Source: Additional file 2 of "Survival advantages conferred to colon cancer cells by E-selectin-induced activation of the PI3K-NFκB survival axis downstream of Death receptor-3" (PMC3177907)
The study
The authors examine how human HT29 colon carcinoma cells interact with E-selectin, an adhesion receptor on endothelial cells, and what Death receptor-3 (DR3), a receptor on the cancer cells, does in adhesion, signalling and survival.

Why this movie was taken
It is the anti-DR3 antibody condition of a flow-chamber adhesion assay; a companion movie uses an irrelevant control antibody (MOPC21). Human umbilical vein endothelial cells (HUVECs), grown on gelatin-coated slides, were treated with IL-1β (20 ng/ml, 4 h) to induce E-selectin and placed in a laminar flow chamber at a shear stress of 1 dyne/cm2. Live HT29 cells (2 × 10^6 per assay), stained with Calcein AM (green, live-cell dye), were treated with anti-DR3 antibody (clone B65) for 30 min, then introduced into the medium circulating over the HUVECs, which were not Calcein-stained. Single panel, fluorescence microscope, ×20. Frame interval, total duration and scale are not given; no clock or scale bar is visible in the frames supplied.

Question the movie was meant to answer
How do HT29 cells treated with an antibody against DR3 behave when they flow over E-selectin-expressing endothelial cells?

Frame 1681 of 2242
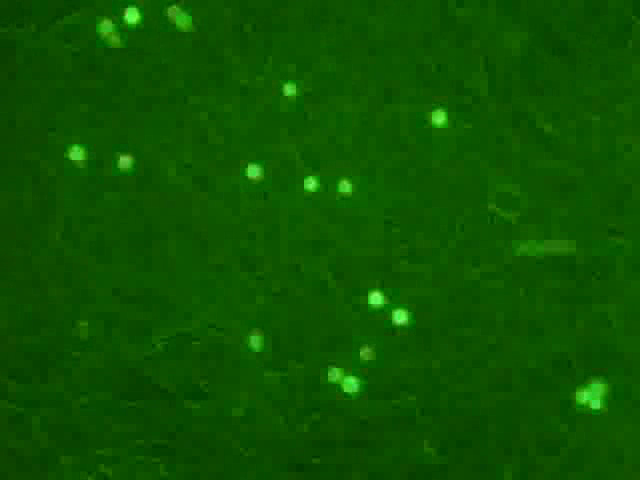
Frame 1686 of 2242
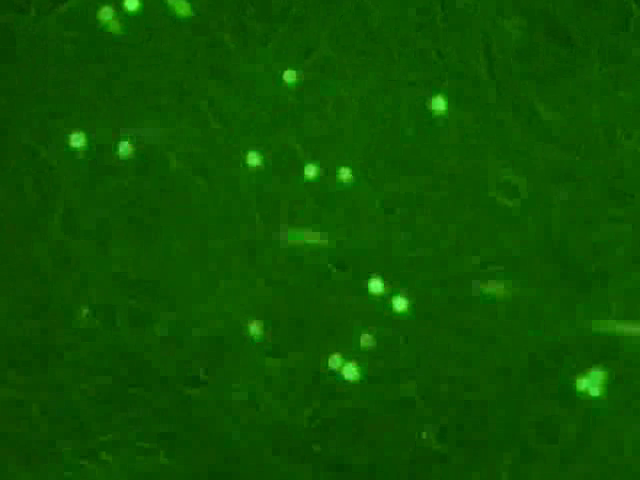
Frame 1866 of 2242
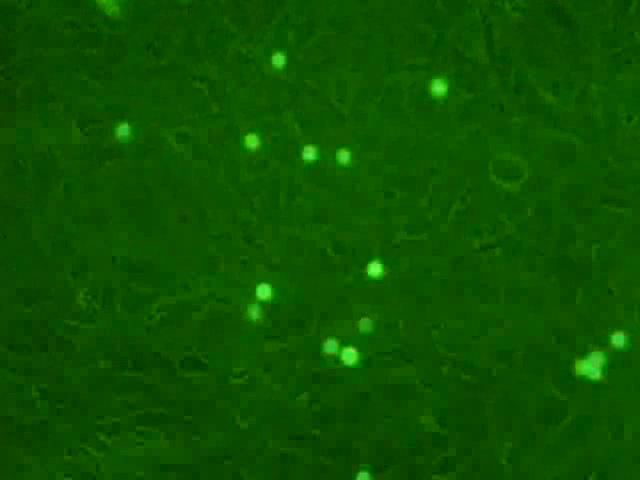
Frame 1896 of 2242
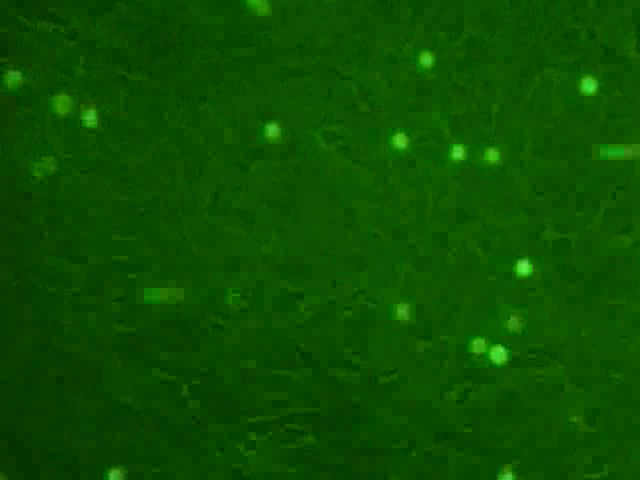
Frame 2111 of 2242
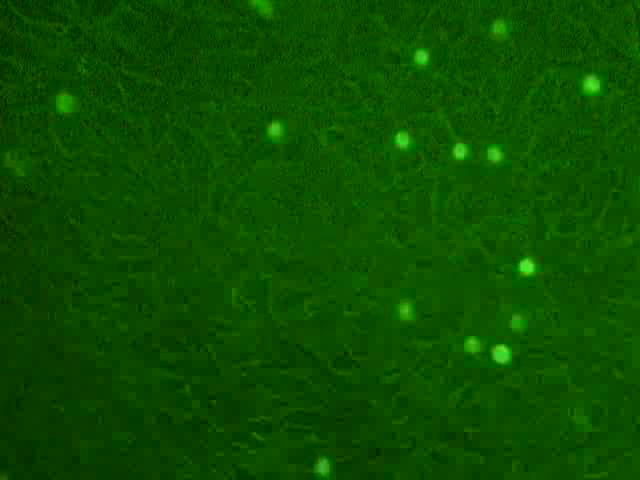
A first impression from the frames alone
One HT29 cell seems to complete two run-and-brake cycles. Measured against bound cells that never move, notes 14 and 16 seem to describe the same cell in the same flow lane. By contact-sheet estimates it creeps under a diameter by 1749, runs about five by 1809, nearly stops until 1896, moves about one by 1930, runs about six to seven by 1990, then brakes to about two and one diameters per roughly 60 frames. Near-arrest was therefore reversible and repeated in one cell, which weakens a fixed firm-versus-rolling classification. Inference: its ligands may sit in clusters that present adhesive and poor faces as it turns, or it may be crossing alternating E-selectin-rich and poor endothelium. B65-induced clustering of DR3 is a speculative third cause.

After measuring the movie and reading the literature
One cancer cell rolls in repeated stop-start bursts
A single colon cancer cell rolling on blood-vessel cells twice sped up more than tenfold and slowed again, but rolling cells in the paper's control movies are just as uneven relative to their own speed, and such jerky motion is already known for selectin rolling.

A colon cancer cell held on activated endothelium by E-selectin should roll, and rolling is rarely smooth. The question is whether one HT29 cell really ran, braked, ran and braked, and what that means.

What could not be tested comes first. No movie blocks E-selectin, rotation is invisible, no time scale is given, and there is one movie per condition. Cause is therefore inferred.

The motion is real in the one cell named. It crept 0.8 diameters to frame 1749, ran 5.0 by 1809, crept 0.85 by 1893 and 1.2 by 1929, ran 6.6 by 1989, then slowed. Bound neighbours scatter by about 0.6 px, and no other cell in its lane came within about 350 px. The cell never fully stops, and the apparent final halt is a frozen movie.

The flow is an unlikely cause, though a second roller launched in the same frames as the first run. Two other rollers did not respond, free cells moved at ordinary speed, and 255 pairs in the control-siRNA movie show no synchrony.

How general is it? Slow-fast switching appears in 5 of 6 rollers here, 17 of 28 in control siRNA, 8 of 10 in DR3 siRNA and 1 of 6 in MOPC21. Repeated runs, by a fixed speed threshold, occur in 7 of 16 rollers with DR3 inhibited and 1 of 34 controls. This counts against my first statement that controls simply do the same. But DR3-inhibited cells also roll faster, and once each cell is scaled to its own mean, the counts are 10 of 16 and 17 of 34, with no difference in speed variability (p 0.69). So unevenness is shared; higher speed goes with DR3 inhibition in these movies, without replicates. The antibody itself is not required, since the siRNA movie lacks it.

The best explanation is ordinary stochastic selectin rolling, for which jerky stop-and-go motion is the described hallmark (PMC1839892). Ligand patches on the cell, known in HL-60 cells (PMC5349612), stay open: my test for repeats at one circumference was negative but is known to be insensitive. Endothelial patches rest on three pairs and are undecided.

The paper mentions rolling as background and plots only attached cells in Figure 1. HT29 cells on IL-1-treated endothelium have been sorted into firm, rolling and tethering (PMC10560084). What is left as new is one worked example of switching, plus a speed difference that needs replicate movies. Interest is low.

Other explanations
1. Joined cells or view shift: excluded (<2%).
2. Flow pulse or uneven frame timing (about 7%). FOR: one other roller launched in the same frames, 1753-1769; main co-run samples 8 vs null 3.6 +/- 2.0; S4 mean pair r 0.15 vs null -0.04 +/- 0.06. AGAINST: 2 other rollers stayed slow then; free cells in or next to the first run moved 220, 314 and 230 px per 4 frames, and 192 and 175 in the second, within the overall 142-324; S3, 255 pairs, mean r 0.02, co-run 9 vs 7.8 +/- 3.1. Flow was sampled by few cells.
3. Ligand patches on the cell (possible contributor, about 35%, not exclusive of stochastic bonds). Test came out against: no dwell peak at one circumference (52 px), mean -0.19 +/- 0.05, 18 tracks. It is weak, because translational tracking also misses patches in HL-60 cells shown to have them.
4. Endothelial patches: cannot be decided; 3 same-lane pairs in S3, r 0.75, -0.05, 0.27 (other pairs mean -0.02, SD 0.29). No E-selectin or HUVEC-border label.
5. DR3 inhibition (not B65 clustering specifically) raises rolling speed and so visible runs: about 30% as a contributor, from the 7/16 vs 1/34 count. B65 clustering itself: about 3%, since S4 has the pattern without antibody. My earlier 'B65 is not needed' stands; 'no condition difference' would not.

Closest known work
Nearest: PMC1839892 (opened): rolling is irregular, jerky stop-and-go with strongly fluctuating velocity. Same behaviour; differs in being leukocytes, largely in silico. Left as new: only a worked example in HT29 cells on IL-1-treated HUVEC.
PMC10560084 (opened): HT29 on IL-1-stimulated HUVEC under flow, events sorted into firm, rolling, tethering; differs in shear (0.25 dyn/cm2) and no single-cell switching in the passages read.
PMC5349612 (opened): HL-60 adhesion patches repeat each rotation; differs in cell, P-selectin and rotation tracking.
PMC5663538 (opened): colon carcinoma lines on selectins, rolling defined as slow, unsteady; LS174T on E-selectin called slow and steady.
PMC3974700 (opened): HT29 flow adhesion counts on E-selectin; no tracks in the passages read.

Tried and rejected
Joined tracks and view shift: rejected. Flow pulse: not supported overall, one same-frame launch of two cells remains. Circumference periodicity: negative, insensitive, no positive control. Substrate patches: 3 pairs, undecided. Final stop after 2105: frozen frames. The first automatic counts (24 S3, 11 S4, 7 S1) were replaced, as they included tracker jumps and short moves; the S3 561-1489 track appears to swap cells. Filtered counts rejected 1, 1, 6 and 4 tracks for jumps (main, S1, S3, S4). S4 was cut 393 times by the tracker, so it mostly samples frames 1-651.

